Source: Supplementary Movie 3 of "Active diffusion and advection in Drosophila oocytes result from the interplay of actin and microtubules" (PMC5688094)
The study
The authors film living Drosophila egg chambers, dissected into halocarbon oil, and measure how material moves in the oocyte cytoplasm around mid-oogenesis (mainly stage 9). They use image-based methods (differential dynamic microscopy and particle image velocimetry) to separate persistent, directed motion from random, diffusion-like motion, mostly for vesicles and cytoplasmic F-actin.

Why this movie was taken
To look at another organelle besides the vesicles seen by DIC. Mitochondria carry a YFP tag (label in the frames: mito.YFP; fly stock sqh-mito.YFP) and appear white on black. No drug treatment or other genetic change is mentioned. It is a single-panel confocal time-lapse; the methods describe imaging one optical plane, about 1.4 µm thick. Frames are about 1.3 s apart; the printed clock runs from 0.0 to 127.7 s. Playback is about 80x real speed. No scale bar is shown. The exact stage of this egg chamber is not stated, and the only labels are the marker name and the clock.

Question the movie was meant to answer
How do mitochondria move in the oocyte, and how does their motion compare with that of other cytoplasmic components?

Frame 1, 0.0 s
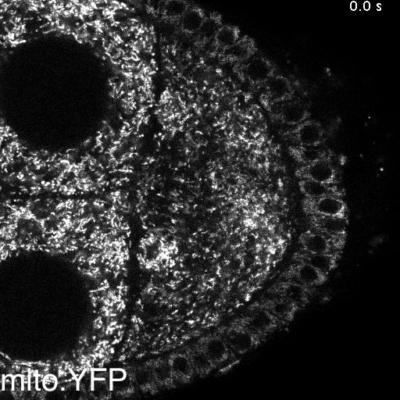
This egg chamber is a germline cyst supplying its oocyte. Polyploid nurse cells, with huge nuclei that exclude mito.YFP, make cytoplasm and organelles and, as known from other work, pass them to the oocyte through ring canals, where gliding microtubules driven by cortical dynein carry mitochondria and other contents in bulk (PMC8896832). Somatic follicle cells wrap the oocyte as a columnar epithelium, their small nuclei dark within thinly labelled cytoplasm. In stage 9 oocytes, kinesin-dependent transport also drives slow cytoplasmic flow, averaging about 14 nm/s (PMC4580948), while a cytoplasmic actin mesh restrains it (PMC2034408). Mitochondria could therefore ride motors, drift with the flow or simply jiggle, and the movie asks which pattern dominates.

At the start, mitochondria pack the nurse cells as short rods and threads right up to the nuclear surfaces. The oocyte holds a looser, uneven population: dense toward its posterior and sparse in the anterior centre, except for two clusters against the nurse cell border, the lower one surrounding a mitochondria-poor core. Beside the upper cluster the border is interrupted and a bright mitochondrion sits in the gap, so this is a candidate ring canal, although its actin rim is unlabelled. The broad, columnar-covered oocyte fits about stage 9, but its nucleus is not evident in this plane. One frame cannot show whether the uneven distribution reflects transport, flow or anchoring; displacement over the coming seconds must tell.

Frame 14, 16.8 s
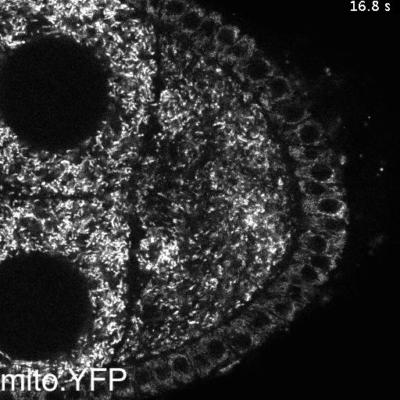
Mitochondria are already entering the oocyte from the upper nurse cell while most others are shuffled locally. At the gap in the border beside the upper cluster, the bright mitochondrion moves out of the throat toward the oocyte, and others just inside move on into the cluster; none is seen going back. This one-way passage makes the gap very probably a ring canal. If follicle cells are taken as 5-6 µm wide, the faster ones cover about 0.1-0.2 µm/s, close to the 0.12 µm/s reported for mitochondria in stage 9 canals (PMC8896832).

Elsewhere, individual rods shift, turn or leave the optical plane, so the fine texture rewrites itself, yet the posterior-rich zone and both clusters stay recognisable. Under this jostling the oocyte also drifts slowly: below the lower cluster, mitochondria move as a group away from the nurse cell border and then posteriorly at very roughly 20-30 nm/s, while follicle cells stay still, so tissue drift does not explain it. The lower cluster broadens slightly, and its mitochondria-poor core narrows as organelles intrude. Active cytoplasm within its actin mesh probably causes the jostling; motors and actin are not labelled.

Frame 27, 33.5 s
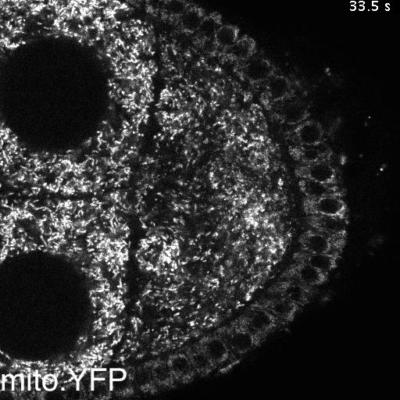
Traffic through the candidate ring canal thins, although it still runs only toward the oocyte. The mitochondria that had just entered move further into the upper cluster and leave a mitochondria-poor space inside the canal, while only a single rod stretches across its upper edge. Above and below the canal, nurse cell mitochondria move toward its mouth, so supply has not stopped. A sparse stretch of cytoplasm passing through would explain this, since mitochondria are the only contents labelled here.

Deeper in the oocyte the slow drift continues. Mitochondria below the lower cluster move away from the nurse cell border and then posteriorly, and those near the posterior drift sideways along it, each only a micron or two at most in this interval and blurred by local turning and neighbour exchange. The posterior-rich zone and both clusters persist because replacement and drift are slow compared with their size.

Inside the ring-like cluster, mitochondria enter the core from its nurse cell side, so the open space shrinks. In the lower nurse cell, rods and threads bend and reorient around a mitochondria-poor pocket above the nucleus, which is probably cytoplasm occupied by other organelles or vesicles.

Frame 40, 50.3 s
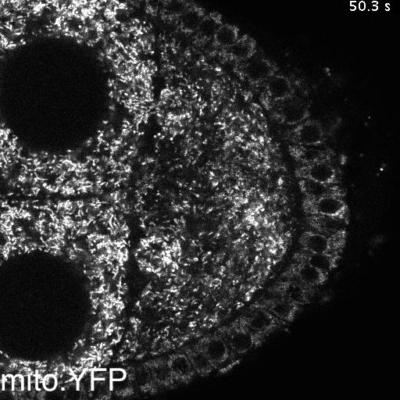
Mitochondria refill the candidate ring canal from the nurse cell side. Rods in the upper nurse cell converge on its mouth and line up along the direction of travel, and from about 45 s the front of this group crosses the border, roughly doubling the mitochondria in the throat. Mitochondria follow one another in file through a fixed opening, as expected if cytoplasm is carried through in bulk. Known dynein-driven microtubule gliding would do this (PMC8896832), but microtubules are not labelled here.

The upper cluster still has a sparse space just inside the canal, so these newcomers have not yet rebuilt it. The slow drift from the lower cluster toward the lateral and then posterior oocyte continues, and in the mitochondria-poor centre what can be followed creeps toward the anterior.

The ring-like cluster keeps its place beside an unbroken border, while mitochondria inside it rearrange and its core stays partly occupied. In the lower nurse cell, the pocket above the nucleus becomes smaller and less distinct as rods encroach on it, so it is not a rigid exclusion zone.

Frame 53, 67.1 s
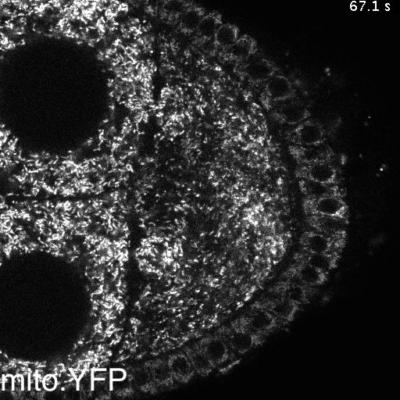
A file of mitochondria now bridges the candidate ring canal continuously. Through most of this interval rods fill the throat, join end to end across the border and advance toward the oocyte, though more slowly than before. The forward movement makes passage through an opening likelier than overlap in depth. Crowding in the narrow throat could slow the file, or the drive could be weaker for a time; the movie does not tell.

Outside the canal, mitochondria mostly change neighbours without going far. Beneath the upper nurse nucleus, a bent mitochondrial thread, or a tight group of them, stays almost in place for the whole 17 s while surrounding rods turn. Nurse cell mitochondria are therefore not carried along as one fluid; local crowding, entanglement or attachment could hold some while others move.

In the oocyte, the slow drift from below the lower cluster toward the posterior continues. The ring-like cluster has broadened, and its core is more irregular and broken up as mitochondria enter from the nurse cell side and move inward. The border beside it stays unbroken in this plane, so a canal just above or below is possible but only a guess.

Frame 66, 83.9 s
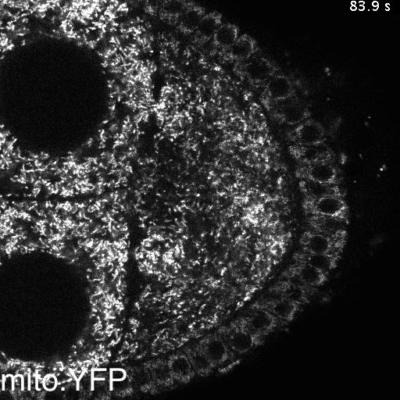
Delivery through the candidate ring canal speeds up and piles mitochondria against the oocyte side of the border. The bridging file pushes through, rods from the upper nurse cell fan in toward the mouth behind it, and a dense clump forms just inside the oocyte, filling the sparse space that had been there. The upper cluster becomes denser as a result, so it is at least partly a pool of recent arrivals. The canal's actin rim is unlabelled, but steady one-way movement through the same interrupted border makes simple overlap in depth unlikely.

The larger oocyte pattern changes little because the incoming mitochondria slow down as they spread from the narrow throat into a wide cytoplasm. The slow drift away from the lower cluster and then posteriorly persists, at roughly a tenth of the canal speed or somewhat more.

Elsewhere, rods turn and exchange neighbours. A small round mitochondria-poor gap is present in the upper nurse cell's cytoplasm between the two nuclei. In the ring-like cluster, more mitochondria now occupy the core, and the cluster keeps its broadened outline.

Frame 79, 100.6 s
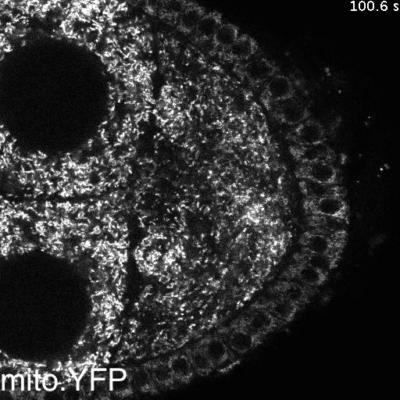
Mitochondria stream through the candidate ring canal and spread into the oocyte. Members of the clump that formed inside the border move on into the upper cluster, covering several of their own lengths in about 15 s, while fresh rods follow through the throat. The jet opens into a fan, with some mitochondria turning aside along the inner face of the border. Their speed, about 0.15-0.25 µm/s if follicle cells are 5-6 µm wide, is far above the drift elsewhere in the oocyte. Cytoplasm leaving a narrow canal for a wide cell would slow and diverge in this way. The upper cluster reaches its densest and then begins to loosen, so its content is turning over rather than being held.

The small round gap between the two nurse nuclei persists and enlarges slightly, and a mitochondria-poor pocket is again distinct above the lower nucleus. A vesicle or lipid droplet could hold such a space open, although neither is labelled.

The ring-like cluster now surrounds a clump of mitochondria, with a poorer zone between clump and outer ring. Its core is therefore accessible cytoplasm in at least part of its depth.

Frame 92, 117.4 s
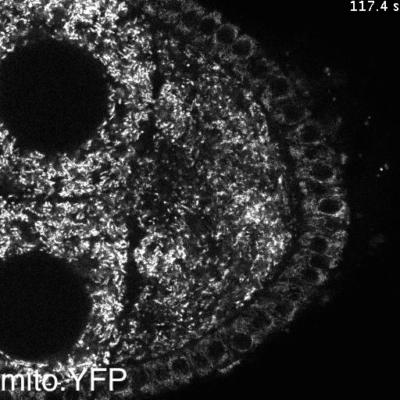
The candidate ring canal now carries cytoplasm with fewer mitochondria, and the upper cluster is hollowed out behind it. Those that entered earlier have moved on to form a rim farther inside the oocyte, and a mitochondria-poor space is left between this rim and the canal. Scattered rods still cross toward the oocyte at about the earlier speed, so flow appears to continue while its mitochondrial content falls. Clearing by a mitochondria-poor slug of nurse cell cytoplasm fits best, though a vesicle-rich slug or a small change in depth could contribute. The upper cluster is therefore not a tethered domain: it fills and thins with what the canal delivers.

In the upper nurse cell, the small round gap does not close but widens into an irregular cleft, with rods lining up along its side nearer the oocyte. In the ring-like cluster the clump merges into the rim and part of the core is open again.

Deeper in the oocyte, the slow loop continues beneath the local jostling: mitochondria drift away from the lower cluster toward the posterior, along it, and back through the sparse centre. Over nearly two minutes the fastest have moved about half a follicle cell's width.

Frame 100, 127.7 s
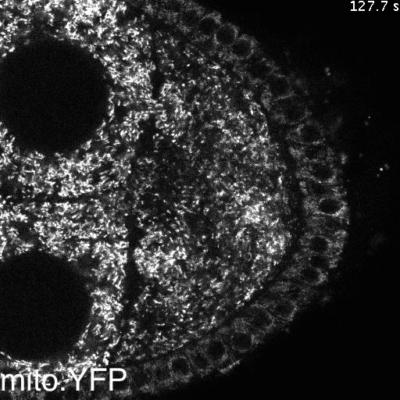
New mitochondria enter the oocyte through the candidate ring canal. Over these 10 s, at least two can be followed across the interrupted border: a straight rod slides through the lower side of the throat and a bright one passes through its upper side, both moving into the mitochondria-poor space left inside. They move at roughly 0.1-0.2 µm/s, taking follicle cells as 5-6 µm wide, and none is seen returning. Delivery is therefore visible, and it comes in bursts that depend on how many mitochondria reach the mouth.

The ring-like cluster partly refills its core and is broader than at the start. In the nurse cell cytoplasm, the cleft persists among nearly parallel rods.

Across 128 s, three motions coexist: fast one-way passage at the canal, a slow loop of drift through much of the oocyte, and local uncoordinated shuffling that dominates what the eye sees. From other work, dynein-driven microtubule gliding probably powers the first and kinesin-driven flow the second (PMC8896832, PMC4580948), with active jostling in the mesh for the third. None of these drivers is labelled here, and the comparison with vesicles or F-actin needs matched movies.

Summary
In this egg chamber, nurse cells packed with mitochondria feed an oocyte in which motors, cytoplasmic flow and an actin mesh could all move organelles. From 0 to 127.7 s, mitochondria show three motions. At an interrupted border beside the upper cluster, very probably a ring canal, they pass one way from nurse cell to oocyte throughout: sparsely at first, thinning near 34 s, bridging continuously from about 50 s, piling up inside by about 84 s, streaming inward to about 104 s, thinning near 117 s and resuming by 127.7 s. The upper cluster fills and hollows out accordingly. Deeper in the oocyte, mitochondria drift slowly in a loop, away from the lower cluster, posteriorly, along the posterior and back through the sparse centre. Everywhere, they also shift, turn and exchange neighbours locally, while the posterior-rich zone persists. The lower cluster broadens and its core progressively fills, apart from a partial reopening near 117 s. Motors, microtubules and actin are not labelled.

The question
The movie answers partly. Most mitochondria move by local, uncoordinated rearrangement: even after drift is allowed for, their pattern changes far more in 26 s than that of the follicle cells. Directed motion is also present. In the lower oocyte it reaches very roughly 20-30 nm/s, and about 10 nm/s near the posterior, taking follicle cells as 5-6 µm wide because there is no scale bar; the same pattern appears in both halves of the movie while follicle cells stay still. This fits slow stage 9 flow, averaging about 14 nm/s in other oocytes (PMC4580948). Canal passage is about ten times faster than that average, roughly 0.1-0.2 µm/s, near the published 0.12 µm/s (PMC8896832). The comparison with vesicles or F-actin is not answered, since neither is visible here; matched movies and differential dynamic microscopy would be needed.

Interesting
First, mitochondria enter through the candidate canal in bursts rather than evenly, with a sparse phase near 34 s and another near 117 s. The cytoplasm probably keeps moving while its mitochondrial content varies. I am confident of one-way passage, less of the cause. Label canal actin and microtubules, photoconvert nurse cell mitochondria, and test whether dynein loss stops the bursts.

Second, the lower border cluster broadens, its core fills from the nurse cell side, and mitochondria drift away from it into the oocyte, although its border is unbroken in this plane. A second canal just above or below could feed it; that is a guess, and a small focus change could mimic growth. Fast z-stacks with a canal marker would decide.

Third, mitochondria remain concentrated toward the posterior although many there drift along it. The enrichment is thus not a fully fixed store; slow exchange, recirculation or anchoring of a subset at the cortex, perhaps by germ plasm, could maintain it. The drift is measured, the cause is a guess. Photobleach the posterior zone, and compare kinesin loss, actin disruption and oskar mutants.

